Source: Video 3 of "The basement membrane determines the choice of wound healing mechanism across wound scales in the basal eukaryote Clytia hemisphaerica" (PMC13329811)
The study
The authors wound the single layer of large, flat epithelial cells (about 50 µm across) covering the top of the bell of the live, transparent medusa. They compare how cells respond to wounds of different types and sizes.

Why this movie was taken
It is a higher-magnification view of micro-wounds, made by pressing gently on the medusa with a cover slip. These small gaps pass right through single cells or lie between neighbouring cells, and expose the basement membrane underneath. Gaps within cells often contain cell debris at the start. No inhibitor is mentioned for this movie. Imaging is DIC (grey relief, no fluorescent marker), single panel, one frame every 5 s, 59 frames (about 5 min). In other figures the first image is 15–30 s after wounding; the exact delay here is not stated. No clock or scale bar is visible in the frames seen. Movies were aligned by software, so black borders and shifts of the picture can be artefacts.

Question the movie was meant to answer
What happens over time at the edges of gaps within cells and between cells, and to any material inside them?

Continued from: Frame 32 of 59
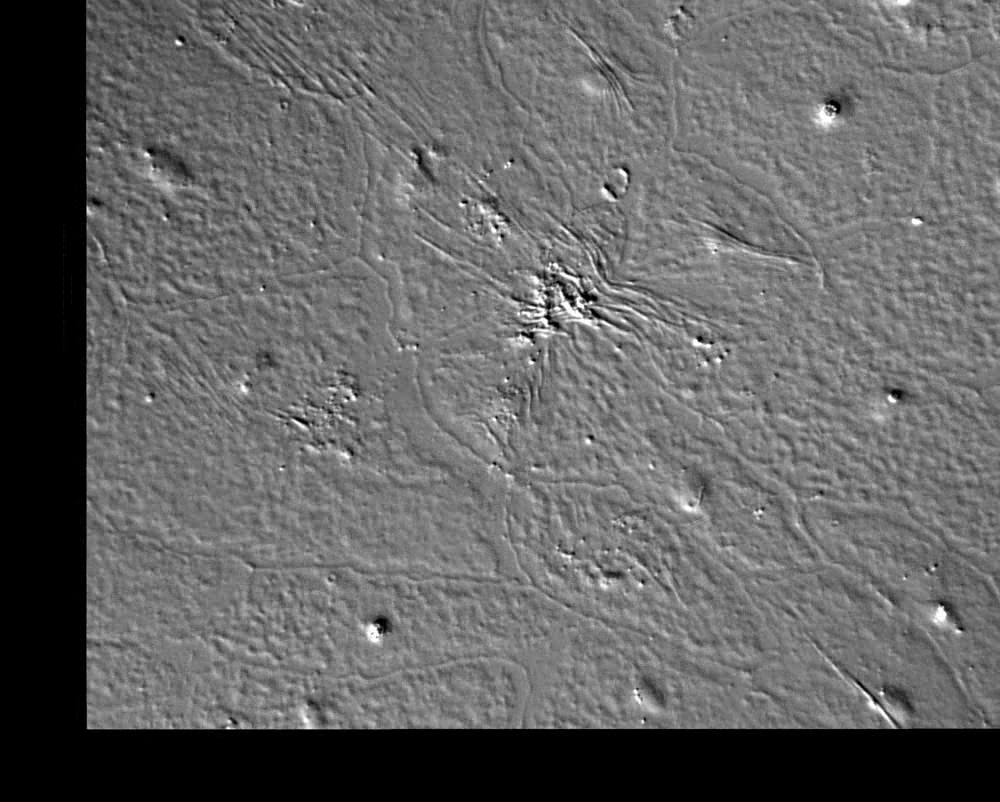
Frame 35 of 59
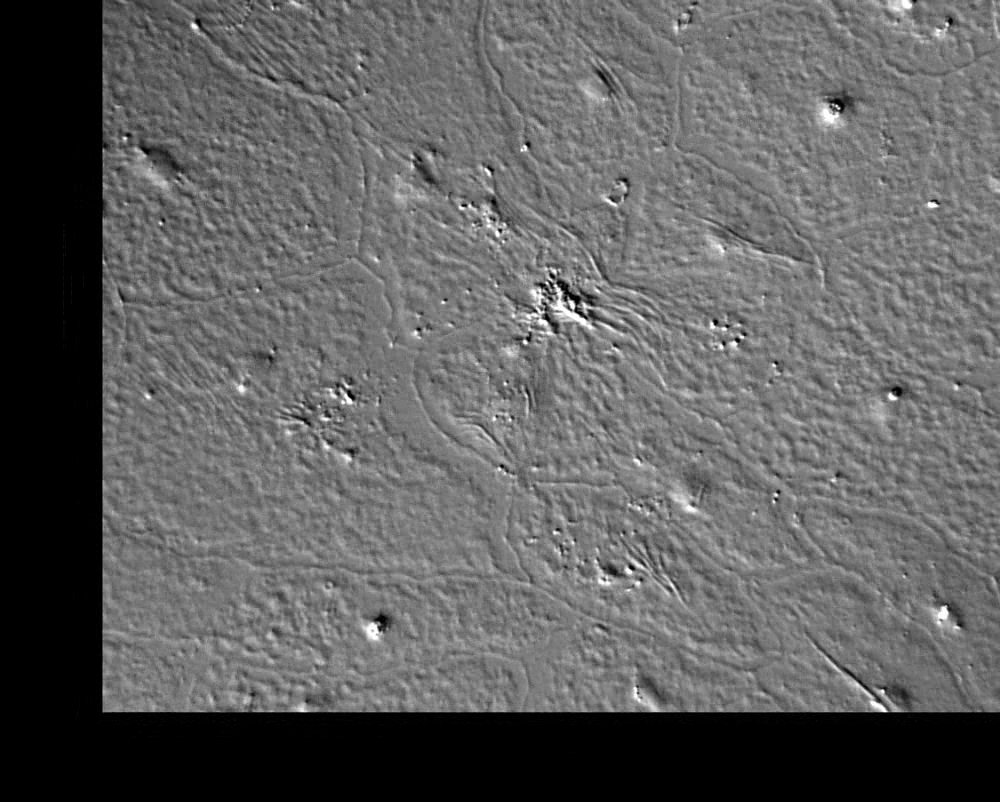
The repaired cells are releasing the long-range tension while small contractions come and go at individual sites. The folds linking the central wound to the upper-left repair persist for 5 s, then largely vanish over the next 5-10 s. The cell border they crossed now stands out as a continuous, gently wavy line, and granules at that end lie scattered. Such an abrupt loss fits a contractile link switching off or matrix adhesions slipping.

The central repair itself stays puckered, with its debris in a tight cluster and folds still running to its right. Beside the lower repair, a fan of short folds re-forms within about 10 s, and curved creases sharpen near the border between it and the central wound. Actomyosin probably contracts there in local bouts, although redistributed strain, or drag as the sheet slides under the cover slip, could also wrinkle the surface.

The granules that left the lower repair continue to move away from it over uninjured cell surface, so they are shed debris. No bare membrane reopens, so the repairs withstand these shifts.

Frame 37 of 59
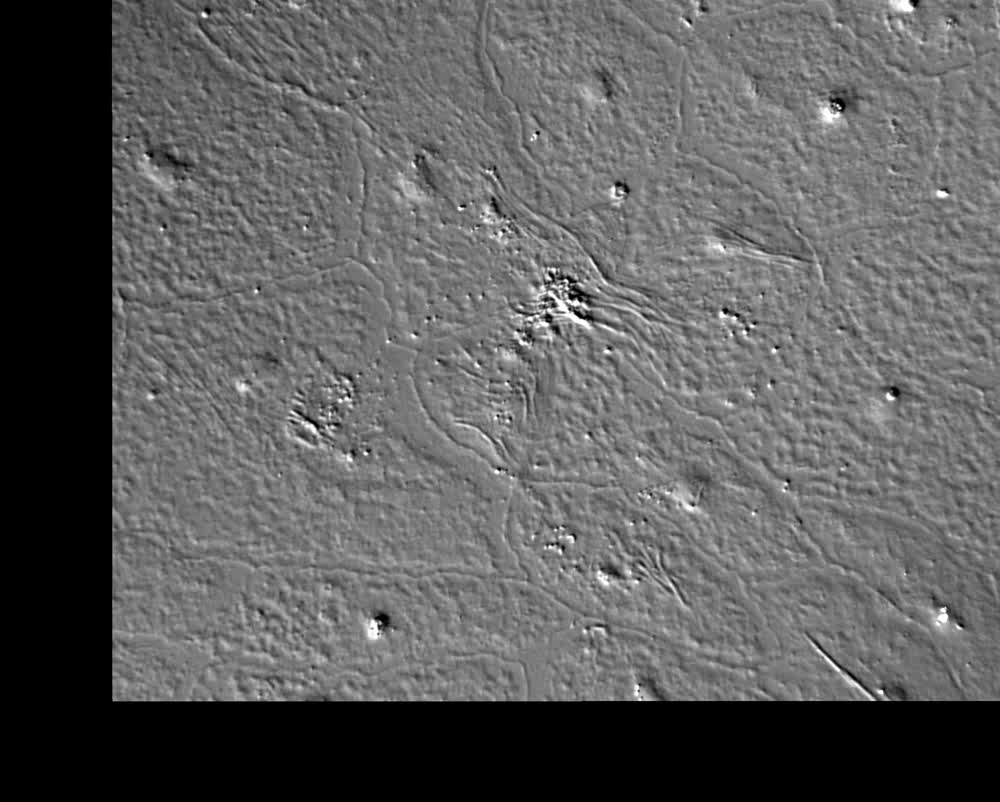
The repaired cells keep contracting in small, separate bouts rather than through one shared pull. In the left torn cell, the short creases beside the debris deepen over 10 s into a prominent fold with several parallel wrinkles along one flank of the granule patch. This steady build-up strengthens the earlier suggestion of local re-contraction, and sharper focus alone would not explain it. Actomyosin in the cortex is probably puckering one side of the repair, with the debris trapped within or beneath the surface.

The central repair stays puckered with its folds still running to the right, so tension there is sustained. A few short creases appear below it, near the neighbouring border. A small ring of granules above and to its right tightens into a compact spot, while a short fold farther up in the same region fades, so neighbouring sites are out of step. At the lower repair, some granules gather into a small cluster as the fan of folds persists. No bare membrane reopens, and the resealed borders remain continuous.

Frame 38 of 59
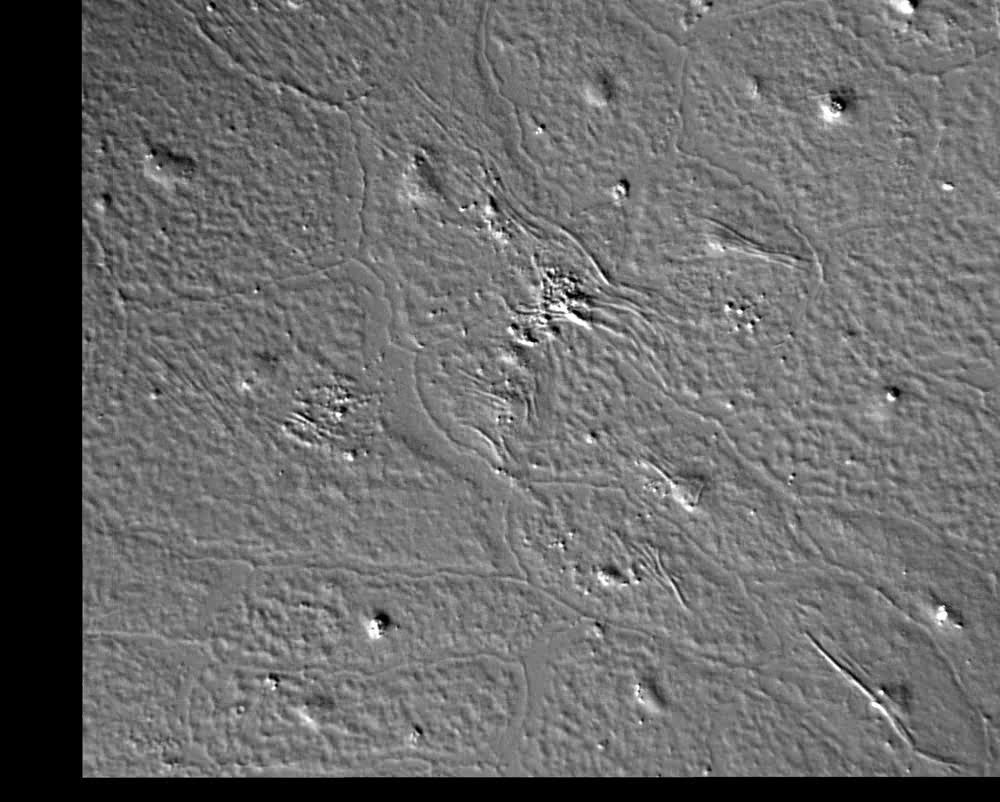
The repaired cells keep pulling in local bouts, and within these 5 s the strain spreads at some sites while others relax. In the left torn cell, the single prominent fold gives way to several finer, parallel wrinkles that now cross much of the granule patch, and the granules line up along them. Contraction in the cortex has probably spread from one flank across the whole patch, dragging the debris with it.

The central repair stays puckered. Fine folds toward the upper left partly return, and creases deepen among the granules below it. A new short fold forms at a small pit farther down and to the right, just as the granules shed from the lower repair slide over it. The cell may be contracting there, but debris caught between cell and cover slip could also snag the surface.

The shed clump to the right of the central repair keeps its spacing as it slides, while the small cluster at the lower repair loosens. No bare membrane reopens. The tissue uncovered at the lower edge is newly seen, not newly changed.

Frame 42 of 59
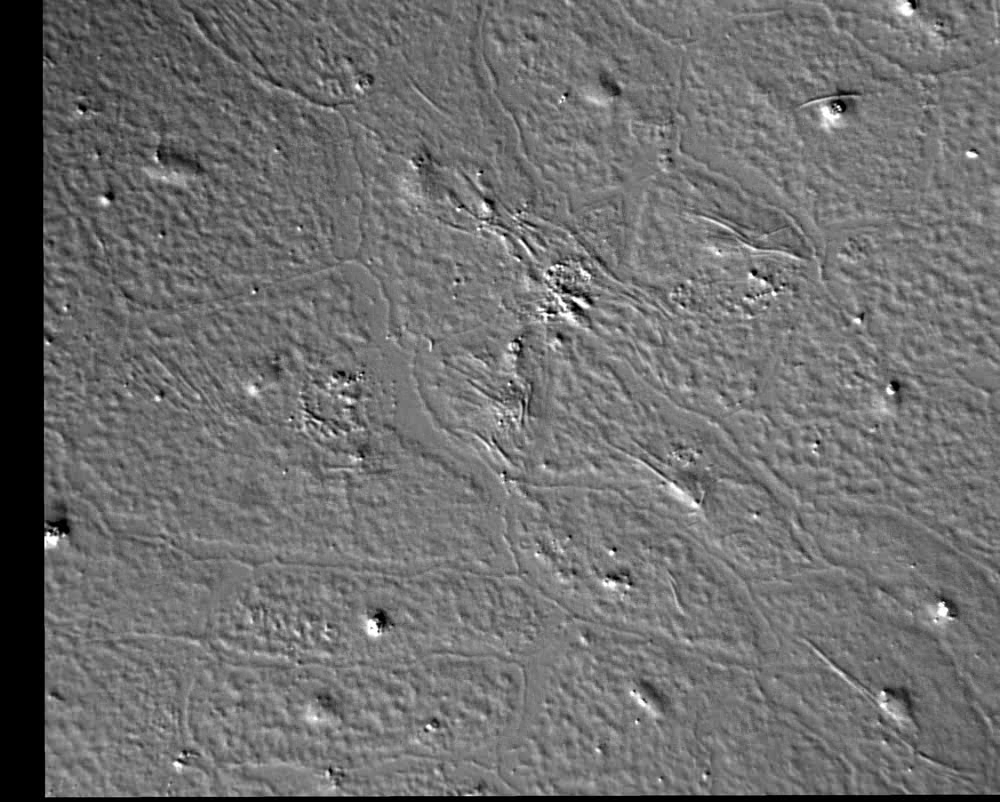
The repaired cells are relaxing older contractions while new ones start elsewhere, and the left torn cell begins to shed debris. It holds its wrinkles for about 10 s, first sharpening into one crease, then releases them by 20 s, leaving its granules in an open ring. The surface inside the ring is textured, so the cell has probably flattened without reopening. The granules at the top of the ring stop following the cell in the last 10 s and hold still relative to other shed debris, so they have probably been squeezed out and now touch the cover slip.

The lower repair loses most of its fan of folds, and the long crease farther toward the lower right thins. The pit between the central and lower repairs draws its short fold into a longer one, and a new crease forms beside a spot in an upper-right cell. The central repair loosens into a rounder granule cluster but keeps folds on both sides.

Smooth strips become clearer along borders above and right of it. These are probably thin, organelle-poor cell margins, although slight separation cannot be excluded.

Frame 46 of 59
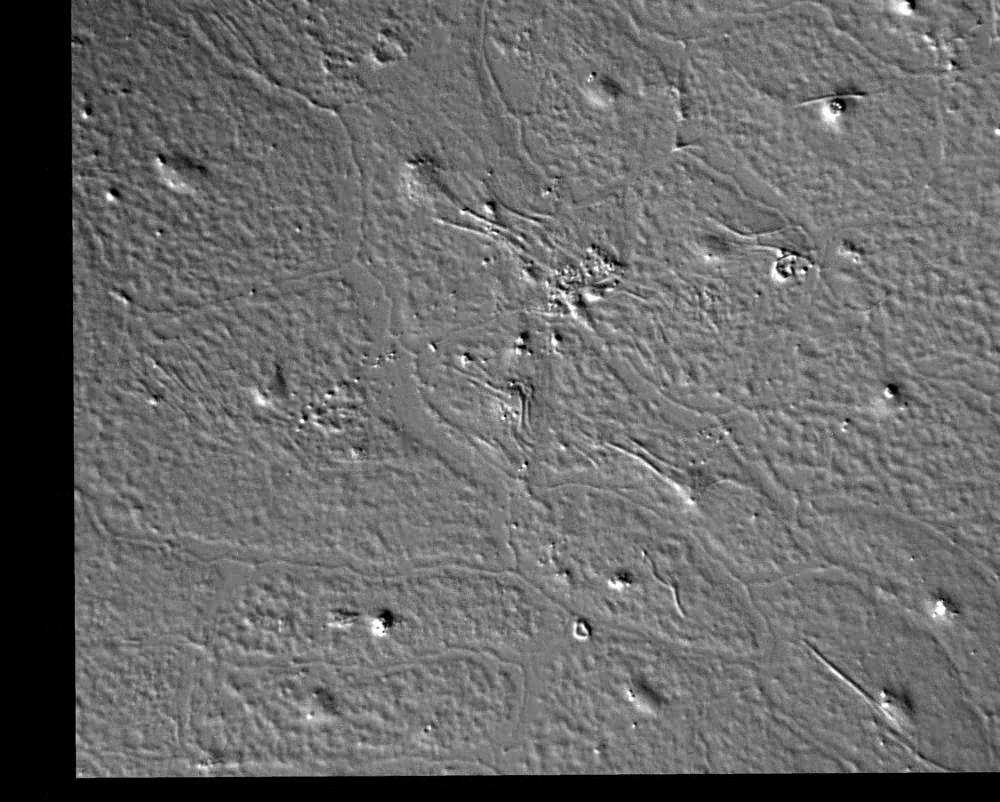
Debris released from the repairs is now sliding across intact cells, because the animal drifts beneath it. The clump to the right of the central repair and the string that leaves the left torn cell move in the same direction at the same rate, matching the drift of the image frame, although they came from different wounds. Neither cortical flow nor transport inside two separate cells would do this. The debris therefore lies outside the epithelium, probably stuck to the cover slip, and the string reaches the smooth border strip by being carried there.

The cells still respond where they touch it. The clump looks more compact as it nears a cell border, and a large fold in the upper-right cell now runs to it, so the surface there is probably caught or contracting against it. The rest of the left torn cell's granules stay with the cell and regroup. Below it, a broad granular patch condenses into a few clumps that shift toward a bright body.

A small ringed body appears at a lower border by 15 s, possibly a bleb, though a tiny new gap cannot be excluded. The central repair loses most of its right-hand folds. The repaired areas remain covered.

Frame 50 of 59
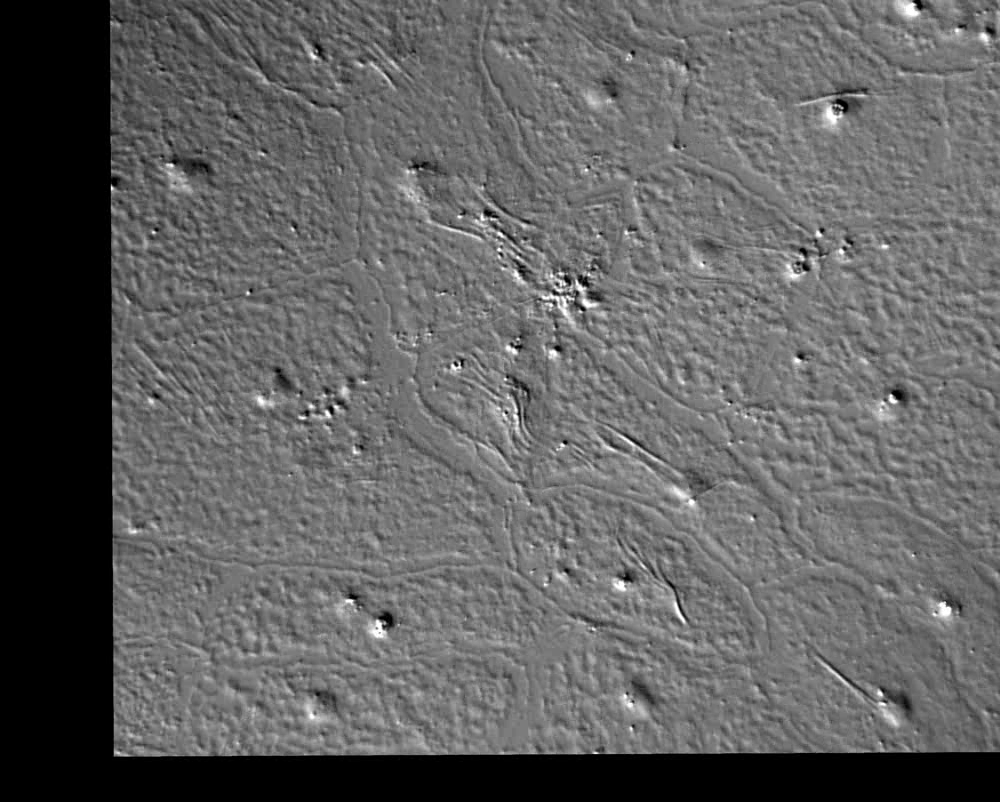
The shed debris keeps moving off the repairs while the cells below relax. Right of the central repair, the loose clump slides on across the cell border with its granules still in much the same arrangement. The large fold beside it disappears once it has passed, which suggests that contact with the debris helped hold that fold. A small granular spot is left at the border, moving with the tissue. The string from the left torn cell likewise crosses the smooth border strip to the neighbouring cell without the strip or border changing. The granules still held by the left torn cell spread, then regroup by 20 s.

The central repair compacts again, with granules lining its upper-left folds. New parallel creases appear farther out in that direction by 10 s, and the lower cell's crease deepens into a small fan. Below the left torn cell, wrinkles beside the bright body give way to a granular clump.

The ringed body on the lower border shrinks from about 10 s and is essentially gone by 20 s, leaving a continuous border. This fits a retracting bleb or a tiny gap resealing. No larger bare area reopens.

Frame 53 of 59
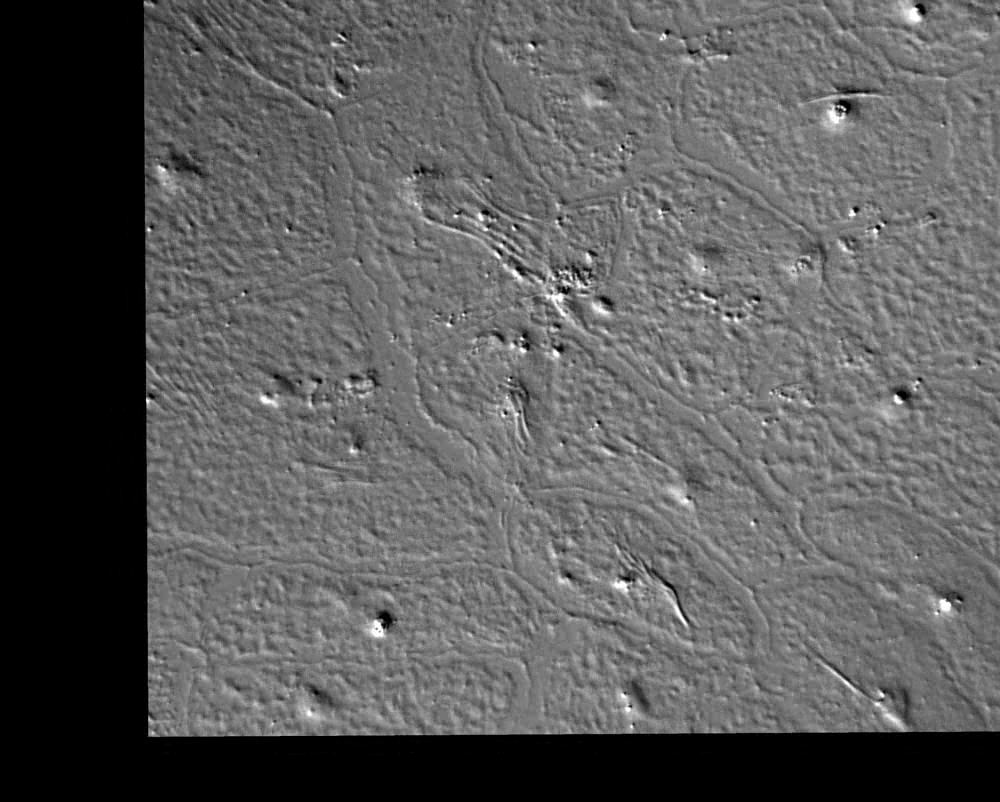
The cells hold a modest, persistent pull at the central repair while many smaller sites let go. The folds toward its upper left join over 10 s into longer, more continuous lines between a pit and the debris cluster, but they are scarcely stronger overall than before. In the same period the parallel creases farther out vanish, leaving scattered granules, and the folds at and beside the lower repair thin. The lower cell's fan persists.

Right of the central repair, the shed clump continues past the border, whereas a new string of granules becomes visible within the cell and stays in place relative to it. These are therefore different material: the string is probably organelles or retained fragments gathered in the cell. In the left torn cell, granules shift toward the border strip and flatten into separate patches as fine wrinkles strengthen below; the direction matches the sliding of the cover slip, so drag may contribute. The clump beside the bright body fades within 10 s, leaving ordinary textured surface. No bare membrane reopens.

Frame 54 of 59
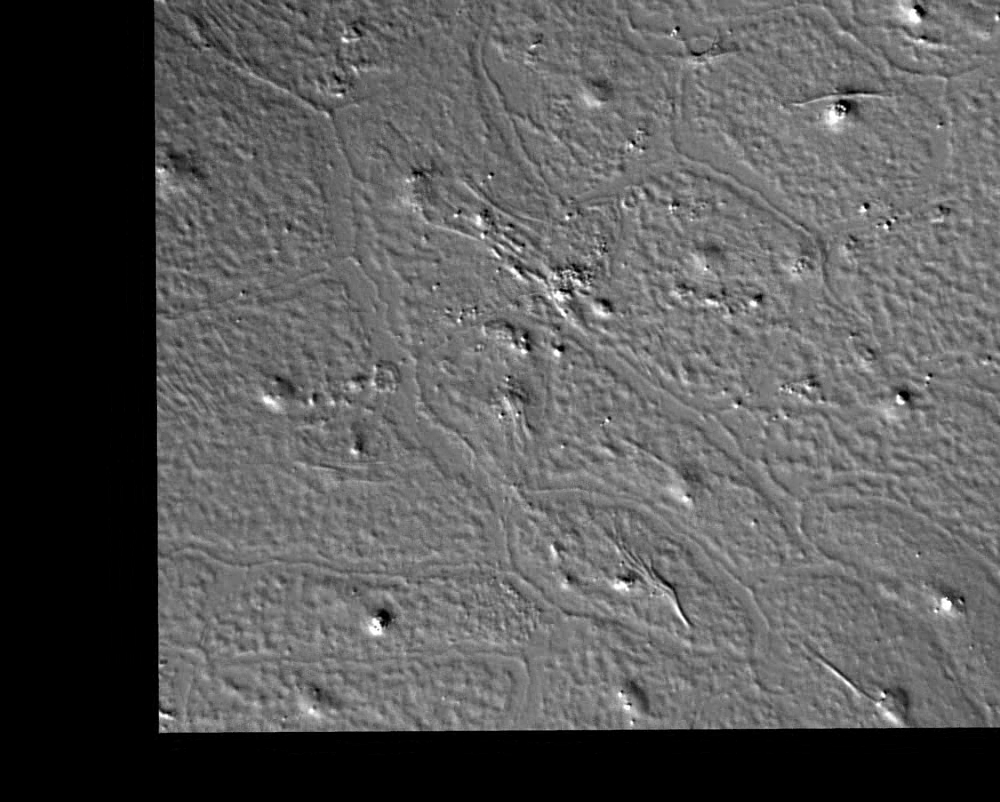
The repaired cells change little in these 5 s, and the central repair keeps its mild tension. The folds toward its upper left look more broken and dotted with granules, but they remain in place at much the same strength, so this is no clear release. The angular creases just to its upper right flatten somewhat. The lower repair's creases soften, whereas the lower cell's fan gains finer branches and the crease in the upper-right cell lengthens.

In the left torn cell, the rightmost granule patch moves to the smooth border strip and rounds into a small ringed cluster, while the nearby border barely moves. The patch travels in the direction in which the cover slip is sliding over the animal, and somewhat farther, so it is probably debris being dragged or rolled along the surface; local cortical flow remains possible. The ring's interior is textured, so it does not look like a new gap, and the repairs remain covered.

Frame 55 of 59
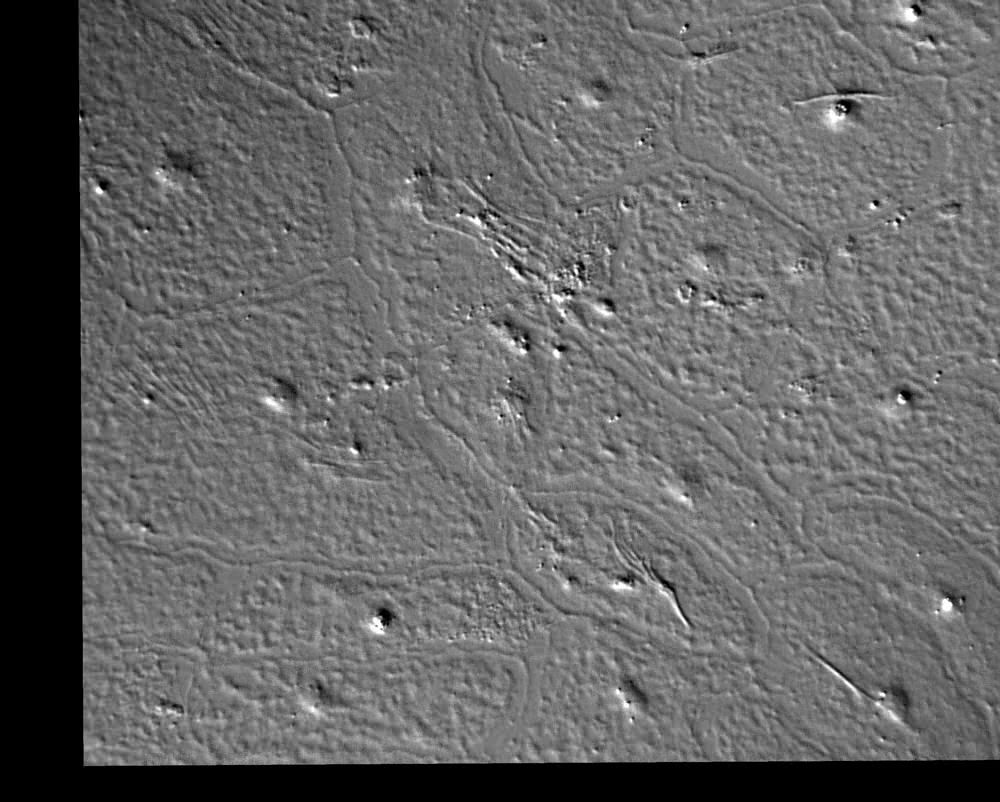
The repaired cells continue small, uncoordinated surface changes, and the granules rearrange with them. In the left torn cell, the small ringed cluster beside the smooth border strip collapses within 5 s into a short, uneven row, while the border stays continuous. The ring was therefore a passing arrangement of granules and not a stable vesicle.

At the central repair, the folds toward the upper left look more continuous, a small change that fits steady mild tension. The granules just below it bunch together, but shed debris from the left torn cell is sliding into this area, so bunching need not mean contraction. Creases at the lower repair weaken further. The lower cell keeps its fan, and short new creases appear beside the nearby border junction. Near its lower border, a neighbouring cell shows a more distinct patch of fine granules, perhaps organelles gathered by weak cortical contraction or a brief surface wrinkle.

No bare membrane reopens. The parallel folds at the far left lie partly in newly uncovered tissue, so they are not evidence of a new contraction.

